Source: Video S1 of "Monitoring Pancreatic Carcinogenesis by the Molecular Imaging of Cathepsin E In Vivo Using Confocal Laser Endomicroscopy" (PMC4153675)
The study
The authors place the carcinogen DMBA in the pancreas of rats and image the tissue in living, anaesthetised animals at intervals from day 0 to day 150, using a fluorescent probe for the protease cathepsin E (CTSE).

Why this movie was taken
It shows normal pancreatic tissue, the reference for the later recordings (probably the day 0 session, though the caption does not give the day). The probe, a fluorescein-labelled peptide on polylysine, is quenched until CTSE cuts it, so signal reports probe activation. It was injected intravenously 72 h before imaging. A handheld confocal endomicroscope probe was inserted through a small abdominal incision and scans the tissue surface and below (excitation 488 nm, detection 505–585 nm). Signal is displayed in blue-violet, apparently a false colour. Single panel; the clock runs from 00:00:08,15 to 00:00:13,16, about 5 s. Scale bar 20 µm.

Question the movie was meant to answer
How much probe signal is there in normal pancreatic tissue, and how is it distributed across the field and over time?

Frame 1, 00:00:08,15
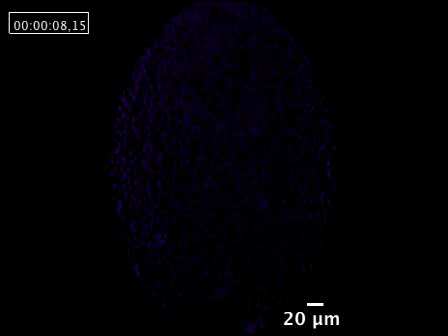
Normal rat pancreas appears to activate very little of the cathepsin E probe at the start of this recording. The tissue is mostly exocrine: acinar cells cluster into acini, make digestive enzymes, largely as inactive zymogens, and release them into small ducts, with islets and capillaries in between. Cathepsin E is an aspartic protease that works mainly in acidic endosomal compartments. Other work finds it scarce in normal pancreas but raised in pancreatic ductal cancer and its precursor lesions, which is why it is used here to follow DMBA carcinogenesis.

The injected peptide-polylysine probe stays quenched until the protease cuts it. After 72 h, signal should reflect activated probe that has accumulated and been retained, not cleavage happening at this instant.

The central tissue is almost dark, with only a few weak spots, and no acinus, duct or vessel can be made out. Faint speckle is densest along one margin, its grains mostly smaller than an acinar cell. It could be slight probe activation, but autofluorescence or uneven contact and detection at the field edge are equally plausible. The darkness fits low cathepsin E activity, although poor probe delivery or a poor focal plane would look similar, so one frame cannot prove the enzyme absent.

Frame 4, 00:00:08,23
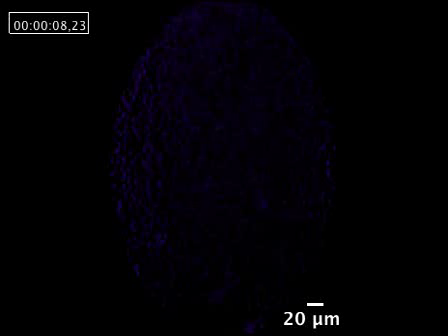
The normal pancreas shows no change in probe activation over this fraction of a second. The central tissue remains almost dark, and the faint speckle along the margin keeps its place and strength apart from slight flicker. This stability is expected if the signal is retained product from the previous 72 h, because cleavage and endosomal trafficking would hardly alter that total so quickly. It therefore says little about how fast cathepsin E is working now.

The tissue also shows no shift from breathing or pulse, though the interval is too short to expect one. The unmoving speckle could thus be probe held in still cells or a fixed background of the detector. If later breathing moves the tissue, grains that travel with it would favour a tissue source, whether activated probe or autofluorescence, while grains that stay put would favour background.

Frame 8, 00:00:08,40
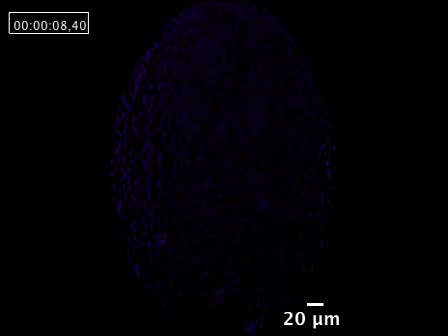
The normal pancreas still activates no visible additional cathepsin E probe. The central tissue stays almost dark, and the same fine grains persist along the margin, differing only by flicker. No cell or group of acini brightens, so this adds nothing new about enzyme activity.

About a quarter second has passed since the start. An anaesthetised rat's heart typically beats several times a second, so this could include about one beat, though less than a full breath. The marginal grains hold their positions, but so does the weak patch in the lower central tissue, and video compression can repeat weak, unchanged areas. With nothing seen to move, the stillness does not yet separate fixed background from probe held in still cells. The endomicroscope tip may also be pressing the tissue still, or pulsation may be too weak to resolve, so a full breath remains the better test.

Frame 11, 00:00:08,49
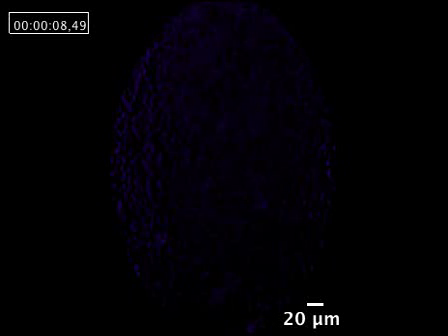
The normal pancreas shows no new activation of the cathepsin E probe in this interval. The central tissue stays almost dark, and its slight changes in brightness are no larger than the flicker between neighbouring frames. The marginal grains and the few faint patches near the lower edge also keep their places. About a third of a second has now passed, probably one or two heartbeats but still less than a breath, so the source of the speckle remains open.

The very faint, diffuse haze over the upper tissue need not be cleaved probe. Fluorescein is detected in a band that also collects flavin autofluorescence, and acinar cells contain many mitochondria rich in flavins. Low signal here therefore sets only an upper limit on activated probe; an uninjected pancreas imaged at the same settings would show how much of it is intrinsic to the tissue or instrument.

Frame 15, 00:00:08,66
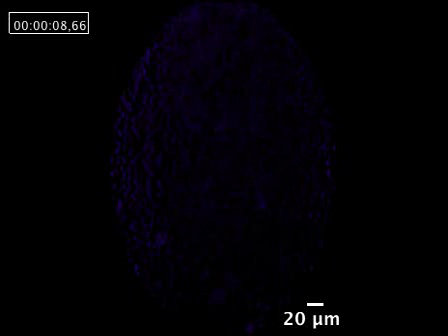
The normal pancreas still shows no rise in activated cathepsin E probe. Its central tissue stays almost dark, and no cell or acinus brightens beyond the usual flicker. The weak haze over the upper tissue changes slightly in texture while most marginal grains keep their places, but at this signal level noise and compression could do that without any tissue movement.

About half a second has now passed since the start. Anaesthetised rats often take 50 to 90 breaths per minute (PMC11979124), so this could include much of a breath, and several heartbeats. The grains remain still, but the weak patch in the lower central tissue also stays in place to within about 2 µm, so no structure yet shows that the tissue moved. The endomicroscope may be holding the tissue, or the rat may be between breaths. The grains therefore cannot yet be assigned either to fixed background or to cells that cleaved the probe.

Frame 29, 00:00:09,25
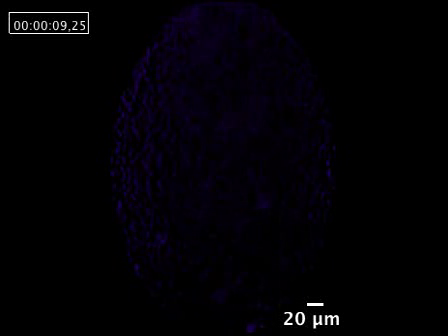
The normal pancreas still shows no general rise in activated cathepsin E probe, and its central tissue remains almost dark. Two weak patches already present at the start of the interval look slightly stronger towards its end: one in the lower central tissue, barely above flicker, and one at the lower edge, more clearly. An increase within a fraction of a second is too fast to read as probe building up in cells. A tiny shift in focus or contact, which would reach separate structures together, explains it better than new protease activity, though noise could account for the weaker change.

About 1.1 s has now passed since the start, probably long enough for roughly one breath and several heartbeats. The marginal grains hold their positions, but the lower central patch also stays within about 2 µm. Stillness alone therefore does not yet tell fixed background from tissue pressed still by the endomicroscope tip.

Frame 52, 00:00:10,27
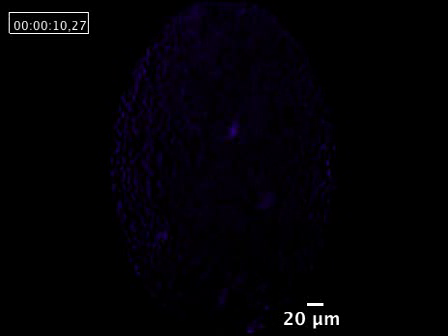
The normal pancreas now shows one distinct cell-sized focus of fluorescence in its otherwise dark central tissue, roughly 10 by 20 µm. It emerges within about a quarter second, near 9.7 to 9.85 s, dims by roughly a quarter by about 10.1 s, then recovers in about a tenth of a second and is strongest now. Probe cleavage and accumulation should not rise and fall that quickly, so a fluorescent structure has more likely come into the optical section through slight breathing, pulse or hand movement. The weaker lower patch spreads as the focus emerges, which suits a small shift in depth affecting both. The focus drifts only about 5 µm, which argues against a cell flowing freely in a capillary.

The focus could be a cell that has retained activated probe, perhaps a resident macrophage or dendritic cell, since other work places cathepsin E in the endosomes of such cells (PMC3855462) and finds macrophages in the stroma between acini in mice (PMC9326506). Autofluorescent material such as lipofuscin is also possible, and the signal cannot identify the cell. No acinus lights up as a whole.

Most marginal grains stay fixed while this focus changes, which supports a fixed background for them.

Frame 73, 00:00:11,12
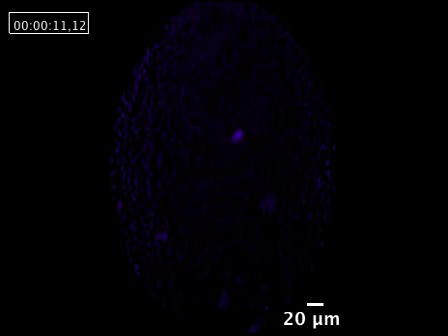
The normal pancreas keeps its fluorescent focus, stronger than before and of similar size, roughly 10 by 15 to 18 µm. That is about the size of one cell, while the surrounding parenchyma stays dark. The focus brightens until about 10.36 s, fades to half by about 10.8 s, regains its full strength in about a tenth of a second, and has just begun to weaken again. As before, this is better explained by movement through the optical section than by new probe cleavage.

The focus also travels about 10 µm and back with each brightening. The weaker patch below it shifts in the same direction by a smaller amount, while most marginal grains hold still. This is the best evidence so far that the two structures belong to tissue moving under the endomicroscope, probably with breathing, pulse or the operator's hand, and that most grains are fixed background.

The focus stays local, so a resident cell holding activated probe or autofluorescent material remains likely. No acinus lights up, and the signal is sparse rather than spread through the exocrine tissue.

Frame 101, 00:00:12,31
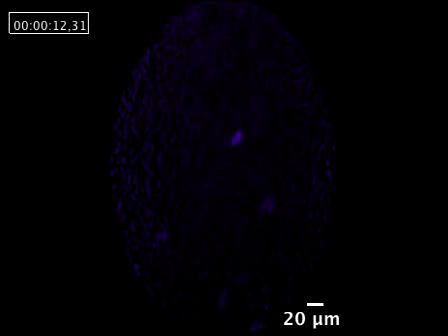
The normal pancreas still shows sparse, local signal: the cell-sized focus and the weaker patch below it persist, and no acinus or duct lights up. The focus passes through two cycles, with low points near 11.3 and 11.9 s and bright phases near 11.5 and 12.1 s, the second its brightest so far. Each recovery takes about 0.2 s, the fading takes longer, and the focus is weakening again now. It moves about 10 µm and back with each cycle while keeping its slanted outline. Such reversible change fits a fluorescent structure sliding through the optical section, rather than repeated probe cleavage and loss.

The repeat time is about 0.6 s, or roughly 100 per minute. This is close to the 50 to 90 breaths per minute reported in isoflurane-anaesthetised rats (PMC11979124) and too slow for a rat heartbeat, so breathing is the likelier driver, though hand movement remains possible. The full recovery also argues against strong photobleaching.

The lower patch shifts in step but changes less in brightness, perhaps because it extends further in depth. A faint spot near the margin opposite the dense speckle also brightens with the focus, as expected if the tissue moves together. Most marginal grains stay put, so background remains likely for them. Whether the focus holds activated cathepsin E probe or autofluorescent material is still unresolved.

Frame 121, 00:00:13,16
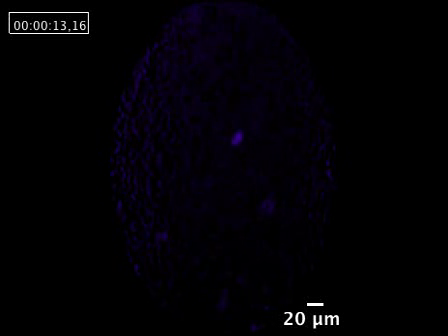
The normal pancreas ends the recording with sparse, local signal: one cell-sized focus and the weaker patch below it, with no acinus or duct lit up. The focus fades to a low point near 12.45 s, recovers within about a quarter second, then stays nearly steady for about a third of a second before weakening slightly. Its outline stays slanted throughout, so it changes in brightness more than in shape. The low point and the next displacement come about 0.6 s after the previous ones, so the rhythm repeats and breathing under anaesthesia remains the likeliest driver. The longer bright phase departs from the earlier pattern, however; a small change in contact, depth or hand pressure could hold the structure in focus.

The focus returns to nearly the same place and shape, so probably the same structure moves through the optical section without any change in the amount of cleaved probe. The marginal grains still hold still.

Overall, the movie fits low cathepsin E activity in normal pancreas, with the focus being either a rare probe-retaining cell or autofluorescence. Five seconds cannot measure enzyme turnover, and one field cannot establish the organ-wide level.

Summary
Normal exocrine pancreas makes mostly inactive digestive enzymes in acinar cells, and other work finds little cathepsin E there. The quenched probe fluoresces after this protease cuts it, so signal at 72 h should show retained product rather than current enzyme turnover.

From 8.15 to about 9.6 s, the tissue showed only weak patches, with no recognisable acinus, duct or vessel. A focus of roughly one cell's size, about 10 by 15 to 20 µm, emerged near 9.7 s, weakly at first, and was distinct by 10.27 s. It then dimmed and returned several times, travelling about 10 µm and back, and was still bright at 13.16 s. Its slanted outline changed little. Weaker patches persisted nearby.

The focus went through about six bright episodes, the first one weak. Its movement repeated about every 0.6 s, and the patch below it shifted in step by a smaller amount. The structures were probably carried through the optical section by breathing, although hand movement is not excluded. The stationary marginal speckle is probably mostly background. No general rise in probe activation was seen.

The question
The movie answers partly. Signal is weak and sparse: the parenchyma is nearly dark at 8.15, 8.40 and 9.25 s, and a single bright focus with a few faint patches stands out at 11.12 and 13.16 s. Over time, the focus fades and recovers reversibly while the wider tissue stays dark, which points to movement rather than changing cathepsin E activity.

This fits low probe activation in normal pancreas. The same study's day 30 recording shows similar isolated foci that come and go on a brighter background, and its day 150 recording is brighter throughout. That agrees with a low starting level only if the display settings were equal. The movie alone cannot prove it, because poor delivery, poor focus or low gain could also darken the tissue, and autofluorescence could produce the focus. One five-second field does not give an organ-wide level.

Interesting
1. An isolated cell-sized structure is much brighter than its surroundings (11.12 and 13.16 s). It could be a macrophage or dendritic cell retaining cleaved probe, since such cells hold cathepsin E in endosomes (PMC3855462), or a lipofuscin-rich cell. Confidence is high that it is local, low on identity. Imaging uninjected and non-cleavable-probe controls, then staining the same site for cathepsin E, CD68 and MHC II, would test this.

2. The focus brightens each time it is displaced, about 100 times per minute. This makes breathing moderately to highly likely, being close to the 50 to 90 breaths per minute reported in isoflurane-anaesthetised rats (PMC11979124) and too slow for a heartbeat. The final bright episode lasts longer than the others, so contact or depth may also have changed. Recording respiration and ECG, plus a brief ventilator pause, would separate breathing, pulse and hand movement.

3. Several weaker patches persist below the focus, including at 13.16 s, and two of them strengthened slightly before it appeared. They might be deeper parts of a sparse cell population, or separate autofluorescent deposits; confidence is low. A depth series with spectral imaging, followed by matched histology, would distinguish these.

